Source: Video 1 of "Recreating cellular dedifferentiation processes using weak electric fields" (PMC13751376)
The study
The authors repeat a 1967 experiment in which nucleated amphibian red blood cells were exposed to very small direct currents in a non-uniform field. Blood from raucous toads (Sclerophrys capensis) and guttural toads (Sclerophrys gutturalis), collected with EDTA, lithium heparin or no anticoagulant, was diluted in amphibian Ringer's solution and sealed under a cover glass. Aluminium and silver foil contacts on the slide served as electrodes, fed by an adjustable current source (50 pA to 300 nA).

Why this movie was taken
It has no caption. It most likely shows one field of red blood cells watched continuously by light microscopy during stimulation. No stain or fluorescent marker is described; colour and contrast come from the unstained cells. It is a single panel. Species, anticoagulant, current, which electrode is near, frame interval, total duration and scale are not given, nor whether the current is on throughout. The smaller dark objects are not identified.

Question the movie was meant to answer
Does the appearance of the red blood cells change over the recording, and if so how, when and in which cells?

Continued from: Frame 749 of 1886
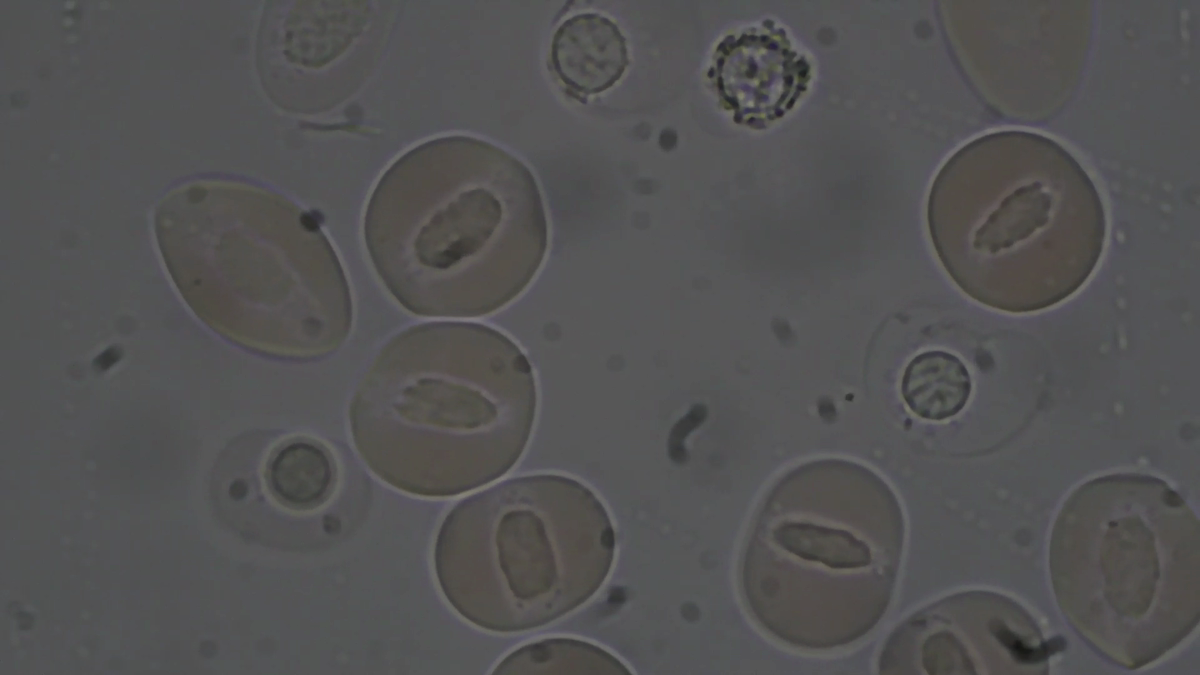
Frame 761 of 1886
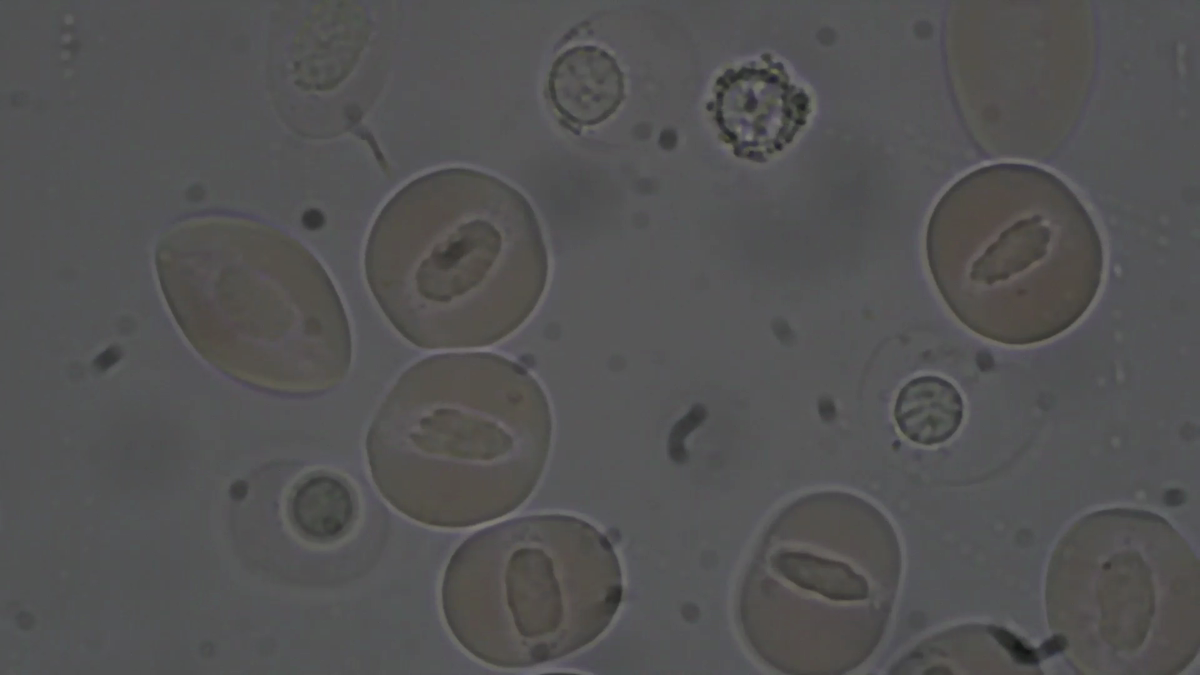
The followed red cells hold their state. Most rounded ones keep their haemoglobin, scalloped nuclei and outlines, the cell below the first responder stays partly drained, and the first responder's ghost keeps its envelope and banded chromatin. The left-hand cells and lower-left ghost slip past one another without changing form, fitting loose attachment.

As the slide is moved away and back, other red cells show how uneven the injury remains. One smooth ellipse with no visible nucleus touches the rounded upper-right cell, and several similar ellipses elsewhere lie near rounded cells and a largely pale cell with an exposed nucleus. Soft focus may hide some nuclei, but not the intact ellipses. Neighbours bathed in nearly the same fluid therefore differ sharply, so a uniform pH or ionic change is not enough by itself; cell age, membrane leakiness or cytoskeletal strength probably sets each cell's threshold. A local current effect is not excluded.

The strand near the top-edge pale cell swings around after the move, probably passively. The dark spot over the upper-left nucleus stays fixed in the optics, so it is not condensed chromatin.

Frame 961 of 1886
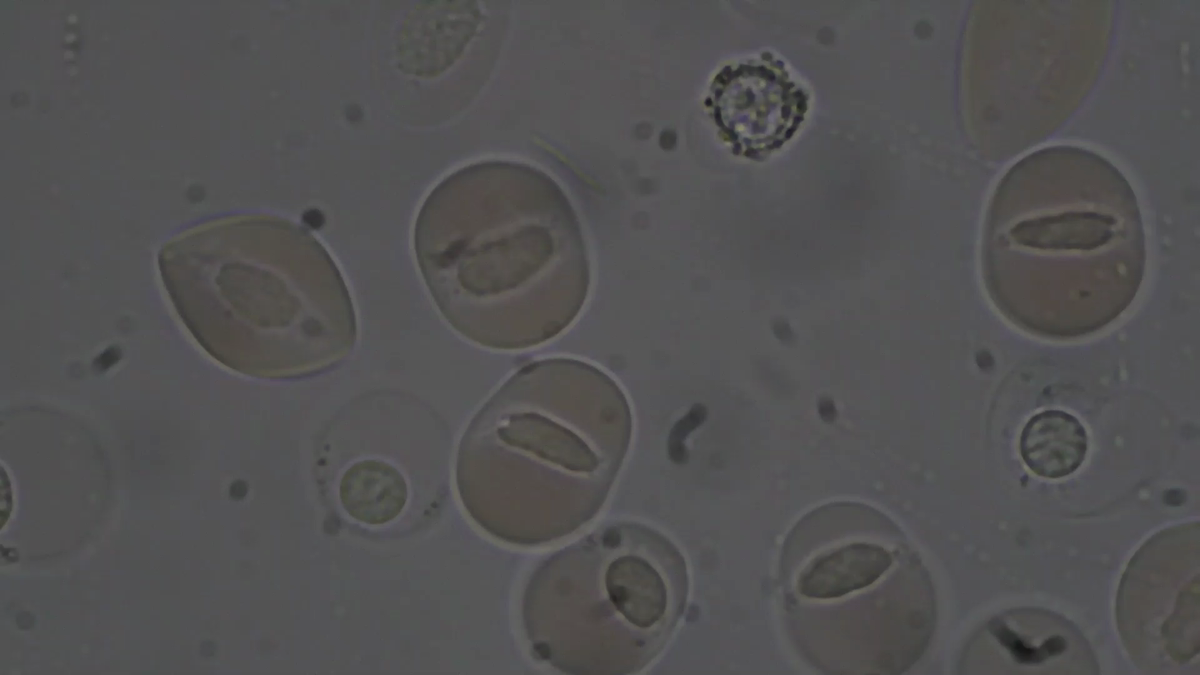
The rounded red cells are advancing along one course from different starting points, and two are losing haemoglobin. In the upper-right cell and the cell below the upper-left rounded one, the nucleus slims and its scallops become less marked, while the cell becomes longer across its nucleus than along it. The original ellipse ran the other way, so this is not recovery; probably the failed marginal band no longer props the old long axis open, and pale streaks at the nuclear tips hint at tethers or folds there. The two lower cells had slim nuclei of the same kind, which shorten and plump late in the interval, fairly abruptly in the left one, so the slim nucleus is a stage. The right one drains steadily to about half its former tint, mostly while its nucleus is still slim, and the left one loses about a quarter, so a leak can precede nuclear plumping.

The lower-left ghost gains rim granules, possibly membrane vesicles, though refocusing helps reveal them. The smooth ellipse at upper right now tapers and shows faint internal outlines, so it too is being affected. The strand leaves the top-edge pale cell, so it was not a firmly attached part of it.

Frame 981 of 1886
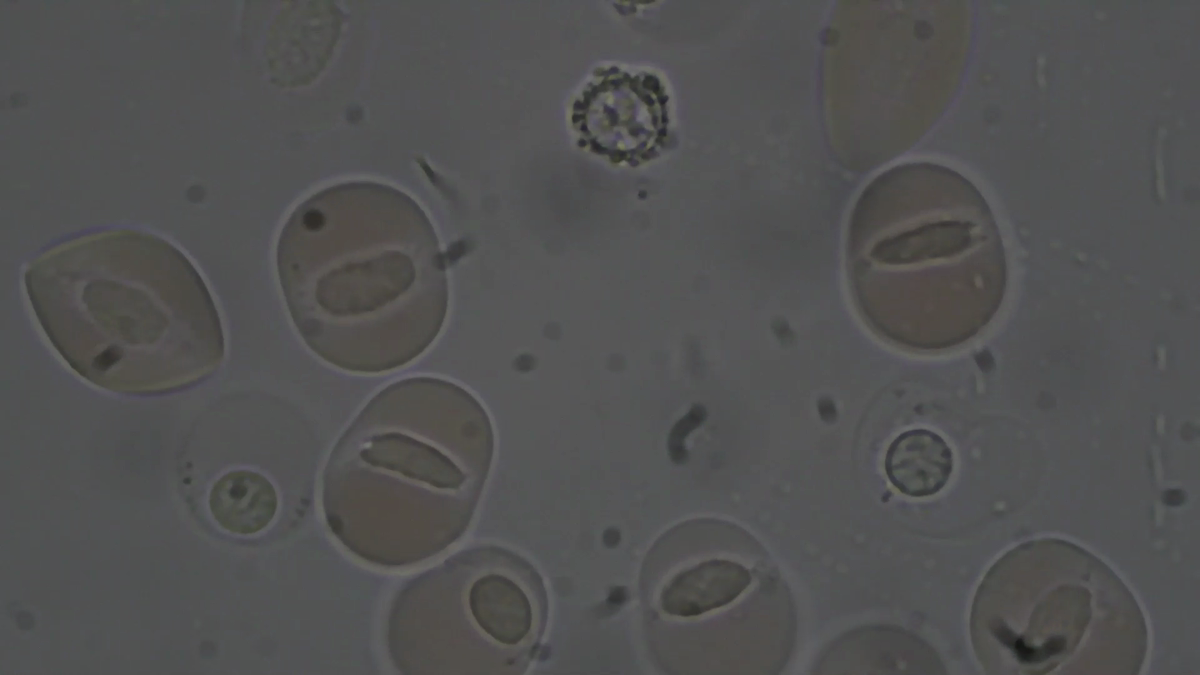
The followed red cells hold their state over this short interval. The upper-right cell and the cell below the upper-left rounded one keep their slim nuclei, and the two lower cells keep plumper nuclei. The left of these stays tinted, while the right one holds less than half its former tint, a partial lysis that pauses rather than finishes here. The dark mark on the left lower cell's nucleus at frame 961 stayed with the optics, so it was not clumped chromatin.

As the slide is moved away and back, every stage of injury appears at once: smooth ellipses with hidden nuclei, a pointed cell, rounded cells and ghosts. This again favours cell-specific thresholds over one uniform trigger.

The pale top-edge cell, briefly seen whole, keeps an elliptical envelope around an oval, granular nucleus. Haemoglobin can therefore probably escape while the marginal band still supports the ellipse, so rounding is not an obligatory step toward lysis. The upper-right ellipse remains tapered, but its faint internal outlines are less clear, leaving nuclear exposure there uncertain.

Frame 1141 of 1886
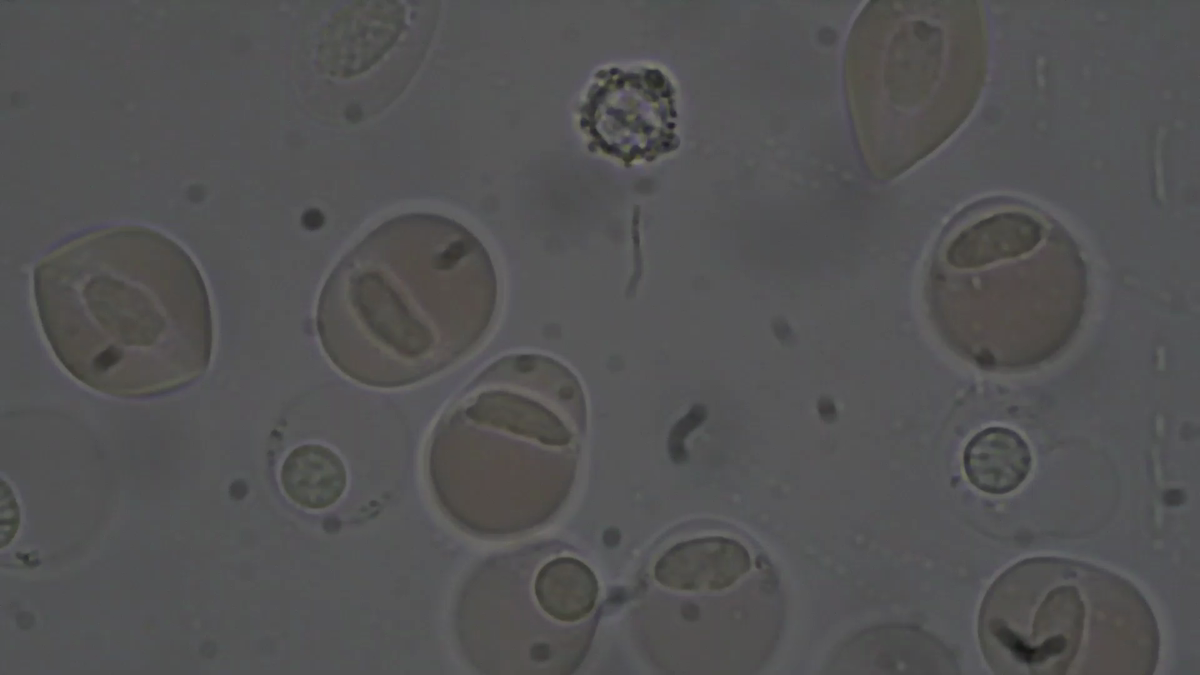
The rounded red cells are losing the central anchorage of their nuclei. In the upper-right cell the nucleus moves to the rim and plumps as the cell becomes circular, leaving most of the haemoglobin on one side and a paler cap around the nucleus; its tint holds meanwhile, so displacement can come before leakage. The cell below the upper-left rounded one goes the same way more slowly: its scalloped nucleus shifts toward one end, dividing a small lobe from a large one. Probably the skeleton linking nucleus to membrane is failing unevenly. The upper-left cell instead turns with its nucleus, which is not yet clearly displaced.

The left lower cell's nucleus becomes round at the rim as its tint falls by about two fifths, so nuclear rounding and leakage advance together there. The upper-right ellipse now clearly exposes its nucleus and sharpens to a point, settling the doubt at frame 981. The pale upper-left cell still resists rounding.

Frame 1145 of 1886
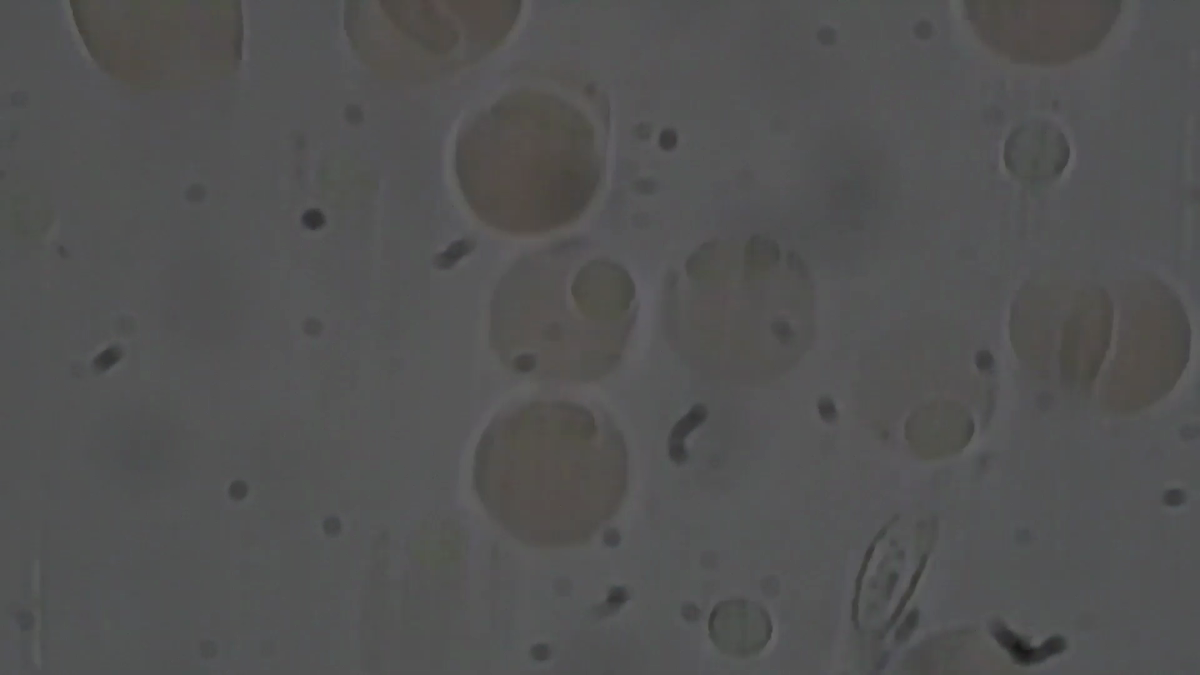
The followed red cells probably do not change state in this brief interval. The slide has been moved, so the field slides and softens, and it brings the lower neighbours fully into view. The left lower cell still holds its round nucleus against the rim, but it and its right-hand partner are clearly paler than the cell above and a newly exposed round cell below. Because all four share this focus, the difference probably reflects partial haemoglobin loss or thinner, more spread cytoplasm.

The newly exposed cell is round and well tinted, with its nucleus pressed to the rim. Nuclear displacement therefore occurs here without visible lysis, as in the upper-right cell. At lower right, a nucleus lies between two haemoglobin-filled lobes, again fitting a local constraint rather than division. A pale cell beside it and an almost bare round nucleus below look like ghosts. The narrow, dark-rimmed spindle might be a thrombocyte or a collapsed cell, but cannot be identified. The angled rod over the lower-right cell stayed with the optics.

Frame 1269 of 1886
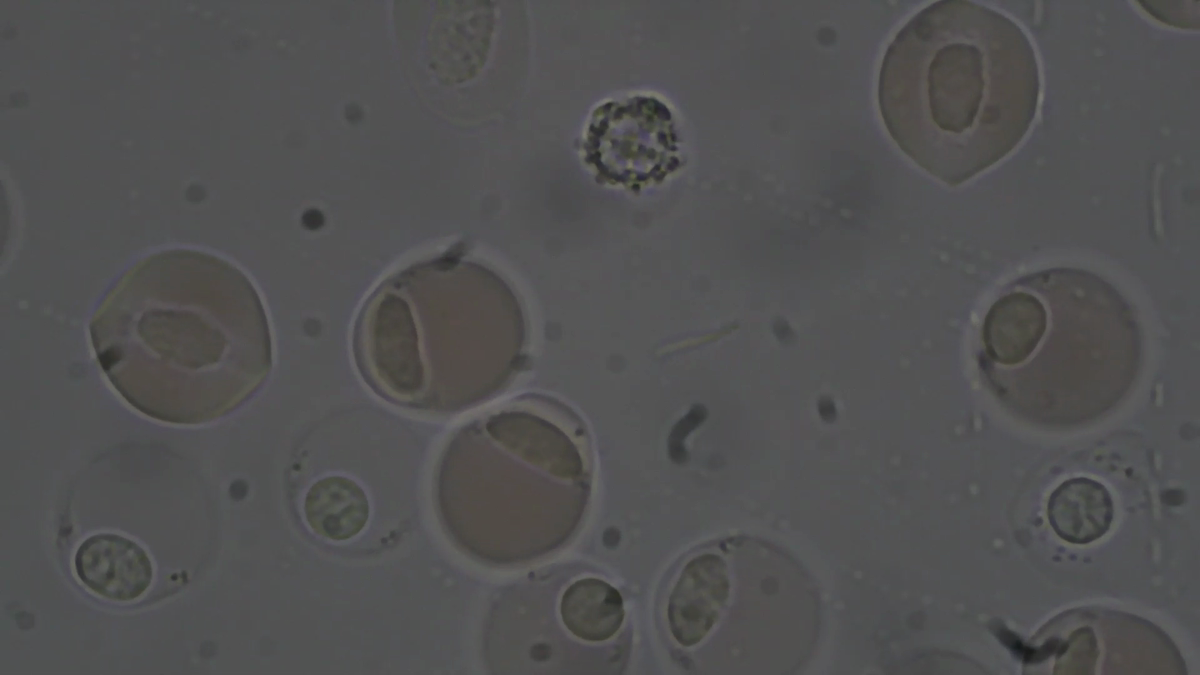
The followed red cells are converging on one injury sequence, entered at different times. The pointed upper-right ellipse shortens and broadens until only a small tip remains, and the pale upper-left holdout finally widens and blunts its corners, so its resistance was a delay. In both, the nucleus is still central. In the already circular cell below that ellipse, the nucleus sits at the rim and goes from oval to round while the tint falls by about a quarter, so rounding and a slow leak now run together.

The upper-left rounded cell loses its anchorage too: its nucleus shifts to the rim and plumps while its haemoglobin stays. Its lower neighbour's nucleus loses its scallops as it thickens, the pale lobe beside it narrows, and its tint also holds. Probably the scaffold holding each nucleus gives way and the stretched, wrinkled envelope relaxes toward a rounder form. The upper-left nucleus covers about the same area throughout, so nuclear swelling is not shown.

The paler right-hand lower cell drops to near-ghost and shows coarse chromatin clumps while its envelope persists. The spiky cell does not visibly change, and no cell recovers its ellipse.

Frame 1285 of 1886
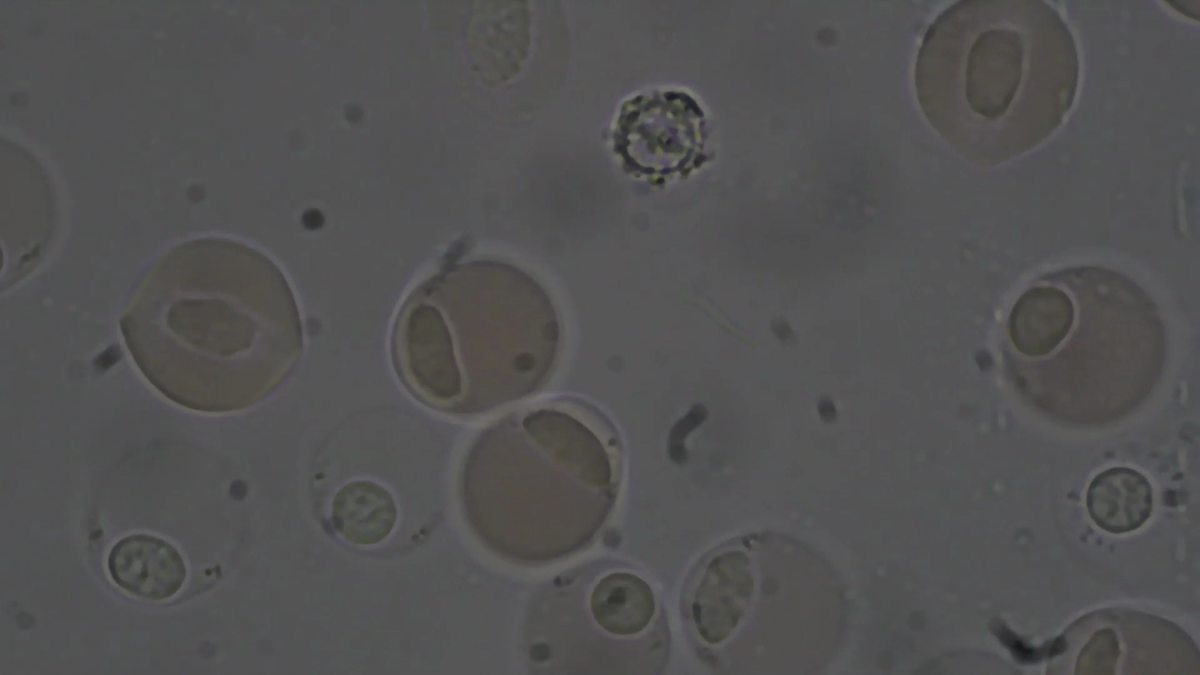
The followed red cells hold their state. The upper-right cell keeps its blunt tip, the three circular cells keep their rim nuclei and haemoglobin, and the ghosts keep nuclei of unchanged size. The fainter granules around one ghost reflect softer focus, not loss of vesicles.

As the slide is moved away and back, neighbours show that the injury is still not complete: two broad, smooth ellipses with no distinct nucleus lie among rounded cells with displaced nuclei, ghosts and an almost bare nucleus with clumped chromatin. The ellipses are larger in outline yet paler than the rounded cells beside them. This supports the frame 697 idea that rounding thickens a flat cell, so light crosses more haemoglobin without any more being present. Their survival again fits cell-specific thresholds, although local exposure could differ. A round granular cell among them may be a leukocyte or a degenerating cell.

The dark spot over the lower round nucleus stays fixed in the optics, so it is not a nucleolus.

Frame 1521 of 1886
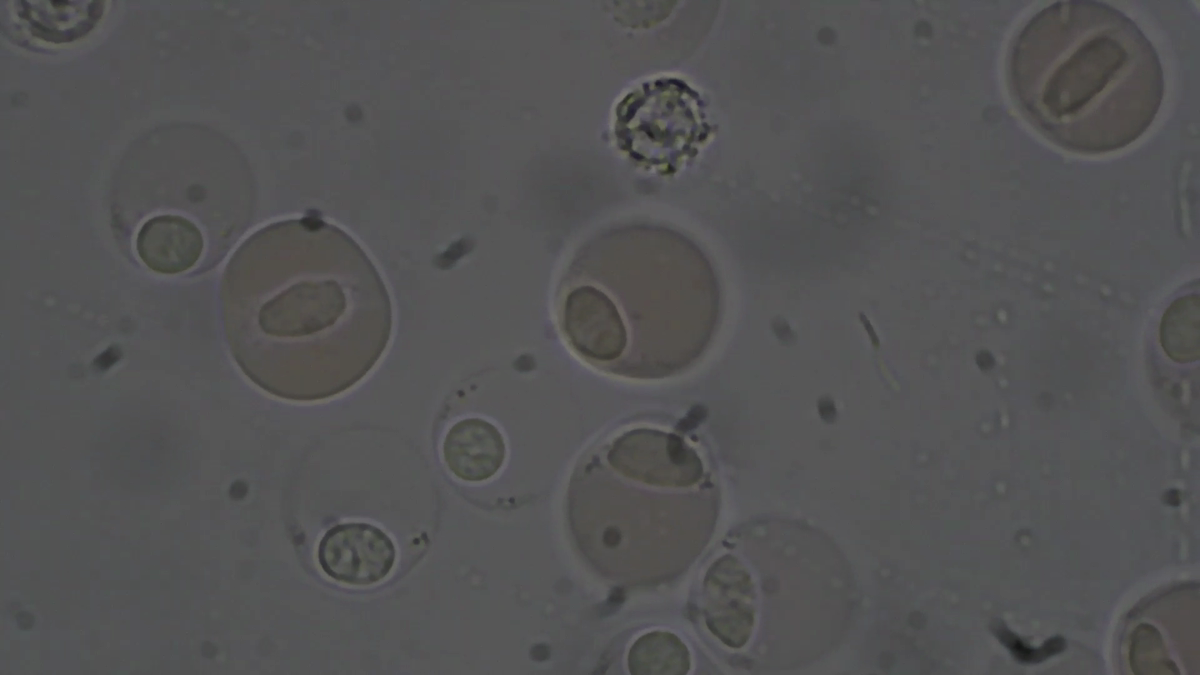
The red cells are advancing along the same injury sequence, and one starts to lyse abruptly. In the cell below the central one, between frames 1381 and 1397, a clear cap opens beside the rim nucleus, the nucleus shortens and plumps, and about a third of the tint is lost, while the touching central cell is unchanged. This matches the sudden release at frame 697, so a membrane failure probably lets haemoglobin out and frees the nucleus together. The leak then slows, and granules collect beside the nucleus, suggesting membrane vesiculation.

The pale upper-left holdout loses its last corner and becomes circular around a central, scalloped nucleus. The upper-right cell loses its tip, and its nucleus slims to a rod flanked by pale streaks, repeating the slim stage seen at frame 961. The central cell's rim nucleus shortens and plumps before any clear pigment loss, which begins slowly after about frame 1405.

The right-hand circular cell, its nucleus already round, loses about half its remaining tint before leaving view. The cell drifting in from the left edge is already a near-ghost around a round nucleus, and the right-hand lower cell loses its last trace of tint. The older ghosts remain stable, and no ellipse returns.

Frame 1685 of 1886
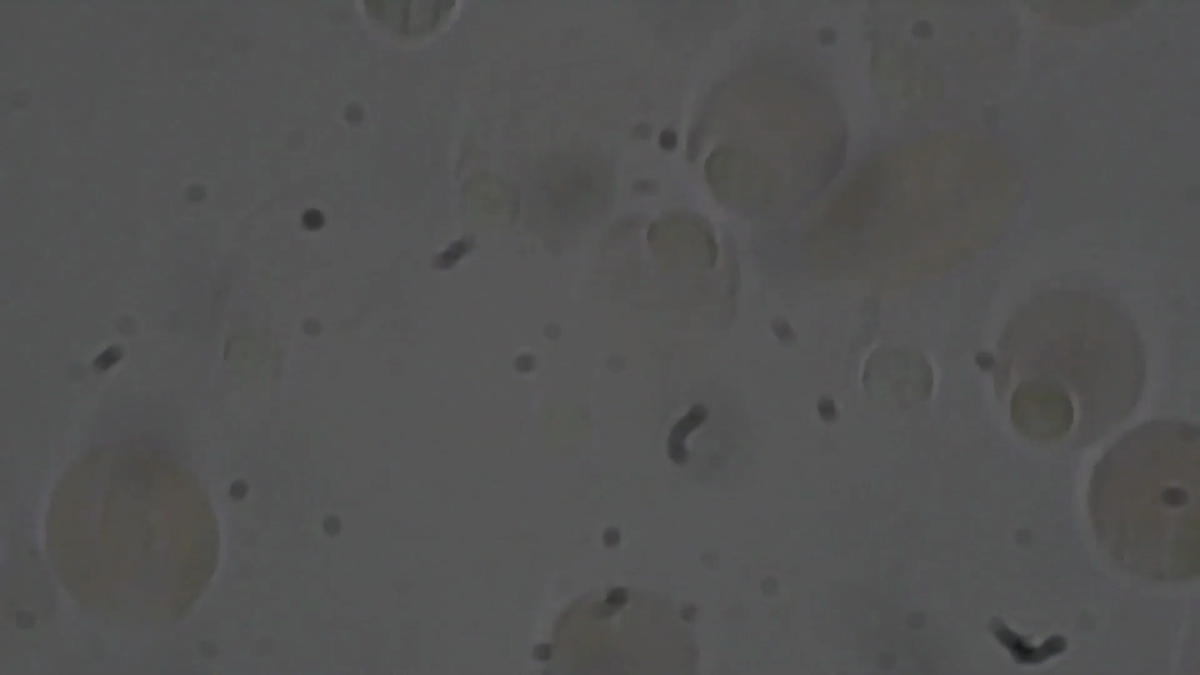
The red cells move further along the injury sequence, and no followed cell visibly lyses. The central cell's rim nucleus rounds up gradually, and granules then gather along the nearby membrane. Its lower neighbour already has such granules, so they probably mark membrane vesiculation or detached cortical material before full haemoglobin loss. That neighbour's nucleus stays dome-shaped against the rim and its tint persists, so any leak is slow.

The upper-left holdout goes from circular to slightly longer across its nucleus while the nucleus slims and turns, repeating the stage seen at frame 961. Even the most resistant followed cell thus takes the shared route, probably once its marginal band fails. The ghosts keep their envelopes and nuclei.

The slide then moves to other cells. A tinted ellipse lies beside rounded cells with round rim nuclei and nearly bare ghost nuclei, again favouring cell-specific thresholds. Poor focus prevents judging whether the ellipse's nucleus is truly hidden.

